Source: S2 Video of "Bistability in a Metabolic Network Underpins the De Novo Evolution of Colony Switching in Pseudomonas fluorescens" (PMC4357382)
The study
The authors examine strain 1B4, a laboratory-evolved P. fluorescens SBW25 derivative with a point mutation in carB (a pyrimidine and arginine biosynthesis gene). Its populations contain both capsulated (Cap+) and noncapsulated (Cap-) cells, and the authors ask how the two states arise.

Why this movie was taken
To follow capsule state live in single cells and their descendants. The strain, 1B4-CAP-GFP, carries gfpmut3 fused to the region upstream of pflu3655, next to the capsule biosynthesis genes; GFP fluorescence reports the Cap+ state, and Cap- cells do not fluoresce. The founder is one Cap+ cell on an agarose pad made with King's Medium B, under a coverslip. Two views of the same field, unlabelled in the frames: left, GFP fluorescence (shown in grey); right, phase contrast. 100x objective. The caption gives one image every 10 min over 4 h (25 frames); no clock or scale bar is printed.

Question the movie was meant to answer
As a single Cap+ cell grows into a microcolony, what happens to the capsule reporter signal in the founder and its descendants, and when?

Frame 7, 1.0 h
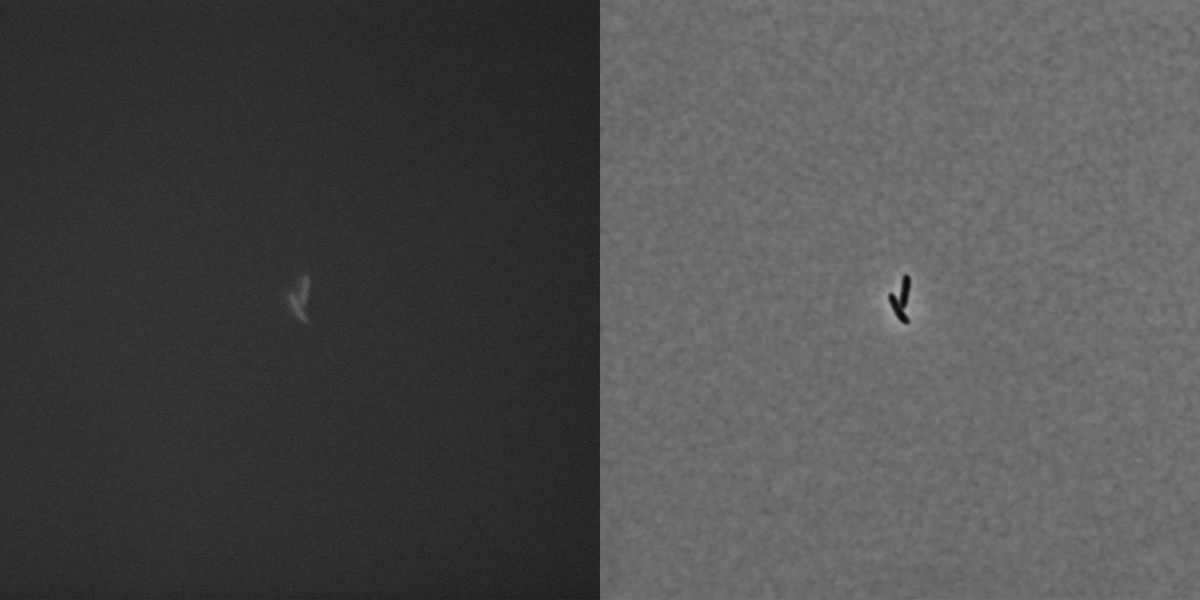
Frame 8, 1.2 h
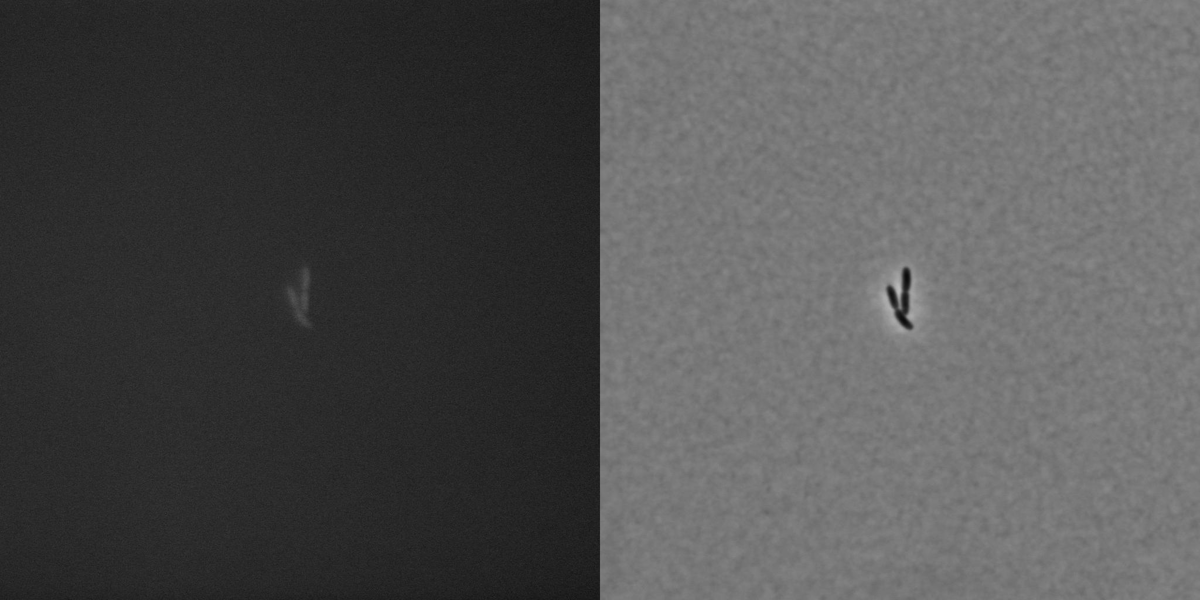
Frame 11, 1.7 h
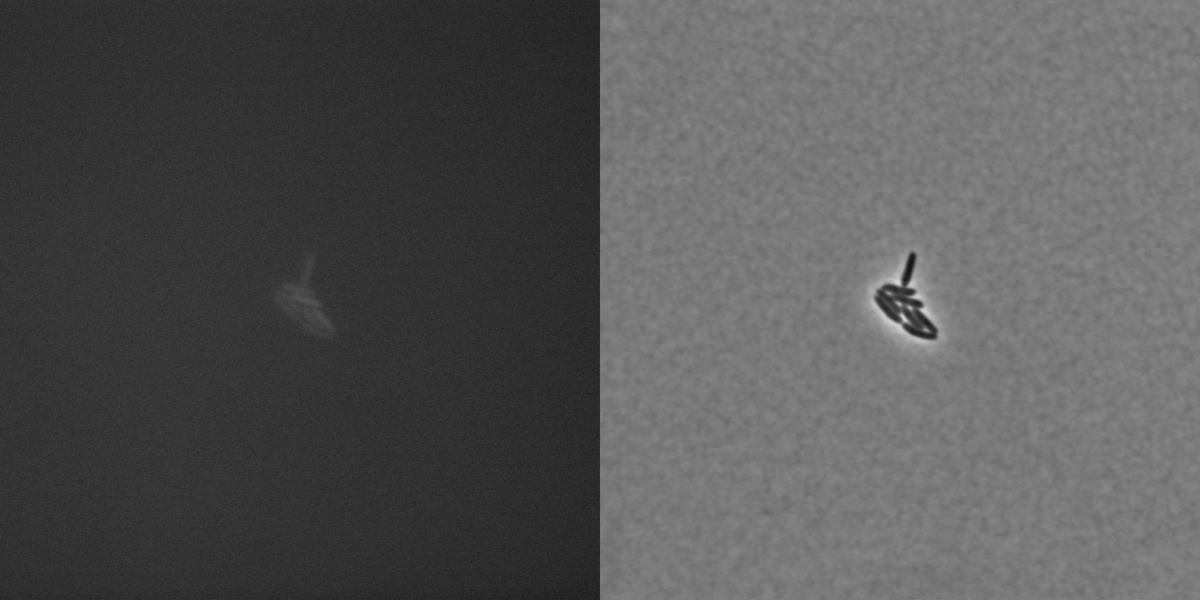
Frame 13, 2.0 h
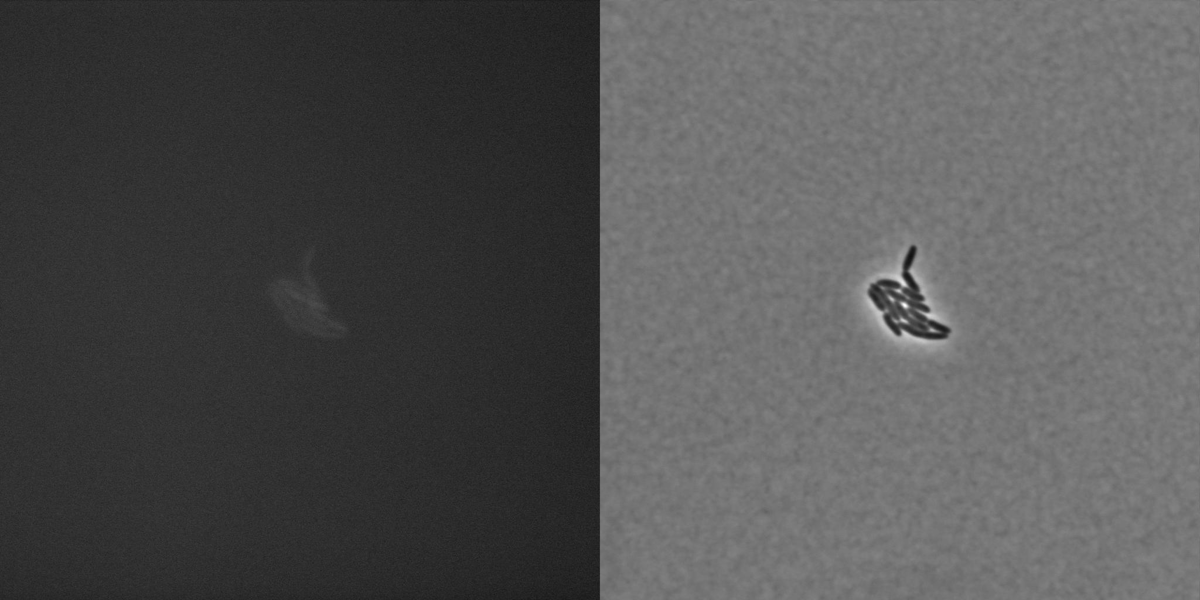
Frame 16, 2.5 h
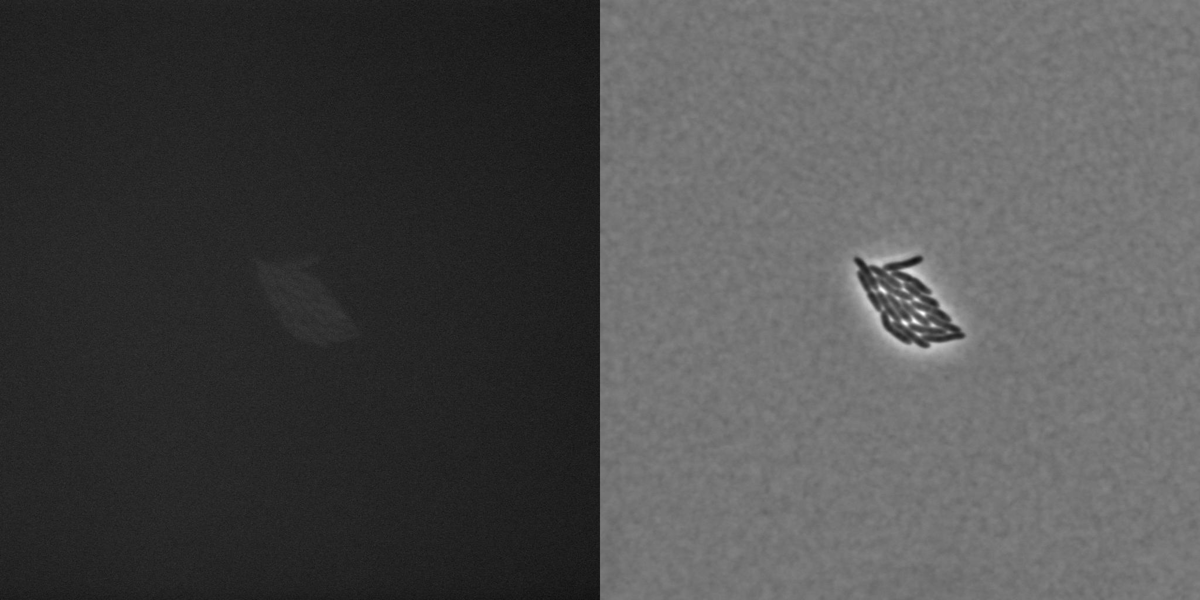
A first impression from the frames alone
One sublineage stays up to about twice as bright as its relatives for one to two generations before joining the faint majority. Seen: at 1.3 h the four cells look alike. By 1.5 h one inner rod is brightest, and at 1.7 h two rods, probably its daughters, shine about 1.5 to 2 times as brightly as the others. The excess is still visible at 2.2 h, weak at 2.3 h and gone by 2.5 h. Known: gfpmut3 is generally stable, so a signal that holds through fast growth needs some synthesis or slower dilution. Inference: the capsule promoter stayed on or briefly fired again in one branch, so sisters left the Cap+ state at different times. The contrast appears after an even start, which argues against simple unequal GFP partition at the first two divisions. Other options are slower growth of that branch, blurred light from neighbours, or a link to cell-pole age. Parentage in the packed cluster is not certain.

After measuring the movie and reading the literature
One bacterial sublineage fades later than its relatives
In the one filmed colony founded by a capsule-making bacterium, one of the four granddaughter branches came to hold more capsule reporter than its share, and two of its descendants stayed up to about twice as bright as their relatives before matching them.

Limits first. This is one colony, and the movie has no constitutive second colour, so reporter timing cannot be separated from general expression noise. Parentage rests on hand tracing, and single-frame branch totals are noisy: branch B jumps about 45% between frames 12 and 13.

The founder is already losing reporter when filming starts. Whole-field GFP falls about 40% over six frames while the cell more than doubles in area, which implies little net synthesis plus probable bleaching. Its descendants do not fade together. At the four-cell stage concentrations are similar (47-61). By frame 11 one rod, R1, is about twice the mean of non-R rods, and 1 of 4 branches, R, holds 36% of fitted GFP in 25% of the volume. At frames 13 and 14 the two brightest of 16 rods are R1's presumed daughters; at frame 15 they nearly match the rest. R2, the other half of the branch, fades earlier.

A crowded colony looks brighter inside even if all cells are equal. I simulated that with noise, tracing errors and blur mismatch. Raw contrast proved worthless as evidence, but the fitted R share never exceeded 0.272 at frame 11, against 0.36 observed. Frames 9-10 do not pass: T or T2 is as bright as R in one fit, and the observed ratio lies at the simulated maximum. The excess is therefore secure for frames 11-14 only.

The reader's refutation tests that could be run came out in favour. R gains 7.3k of GFP over frames 8-11 against 1.3-3.0k in each other branch, and its volume share does not drop. Part of the step at frame 11 is common to the whole field, which rises 22%, so the sustained share, not that step, carries the argument. Extra synthesis in this branch is the best account, about 70%. Sustained versus renewed firing, capsule state itself, and any role of pole age are untested.

The other movie has a Cap- founder and cannot test repetition. The source paper says only that Cap+ founders systematically switch off within a short time, citing this video; S2 Fig shows other data. Its model allows noisy Cap+ duration. The nearest opened result, lineage-clustered mar promoter activity in E. coli (PMC10359894), already shows this kind of pattern, and sister GFP is known to diverge within two generations (PMC7932692). What is left is a single, modest case during capsule-reporter loss. Clock times are uncertain because growth per frame is uneven.

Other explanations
1. Parentage error at frames 10-11 (for example the upper bright rod comes from T2, which was as bright as R1 at frame 10). This would move the surplus to two branches and weaken the synthesis argument, without removing the bright rods. About 15%; not independently tested.
2. Unequal partition of stable GFP at early divisions. For: T and R, apparently sisters, are a little brighter than L and B at frame 8. Against: R's share rises only later. About 5%.
3. Slower growth of R. Against: volume share 0.23, 0.25, 0.23, 0.25, 0.25, 0.25 over frames 8-13. Under 3%.
4. Blur or crowding. For: it inflates raw contrast. Against: fitted R share at frame 11 is far outside the simulated null. About 5%.
5. Tilted or stacked rod, or focus change. Against: 16 rods traced at frame 13, and the excess persists in two separated rods. About 5%.
6. Generic expression noise rather than switch timing. Cannot be separated; at least as likely as delayed shut-off.
7. Pole age. R1 appears to carry the younger poles; one case, not testable.

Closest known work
Nearest: PMC10359894 (passages opened). In E. coli microcolonies, sublineages share mar promoter activity for several generations and differ from one another. Same: lineage-clustered promoter output. Differs: induced promoter, other species and circuit, no shut-off from an ON founder. What is left as new: the same kind of pattern during reporter loss from a Cap+ P. fluorescens founder, in one colony.
PMC7932692 (passages opened): sister-cell GFP equal at division, diverging within about two generations. Similar timescale; differs: constitutive or lac-driven GFP in E. coli. It shows that ordinary expression noise could give this timing.
PMC3935871 (passages opened): arabinose off-switching is homogeneous and rapid; a contrast.
PMC2796861 (passages opened): BexR-ON in P. aeruginosa is heritable and lost only in a stochastic subset; similar principle, different switch.
PMC6173691, PMC7909444 (passages opened): Salmonella SPI-1 ON/OFF; no matching per-lineage shut-off in the passages read.
PMC13251382 (passages opened): P. aeruginosa T3SS priming by lineage tracking; concerns switching on.
PMC6519391 (passages opened): a second SBW25 capsule switcher; no time-lapse in the matched passages.

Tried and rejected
Whole-colony GFP from a phase mask fails from frame 17 on (mask broken), so only frames 1-16 were used. A symmetric halo left directional residuals at frames 8-9 and was replaced by an offset halo. The frame 6 two-cell fit was poor and is not used. Raw peak/median contrast was rejected as evidence after simulation. R1's single-step concentration rise was dropped as a main argument because a non-R rod (T1) shows a similar step in one fit. S1 Video masks are unreliable from about frame 23. A search for a published ribosome or growth account of this capsule switch found nothing open.

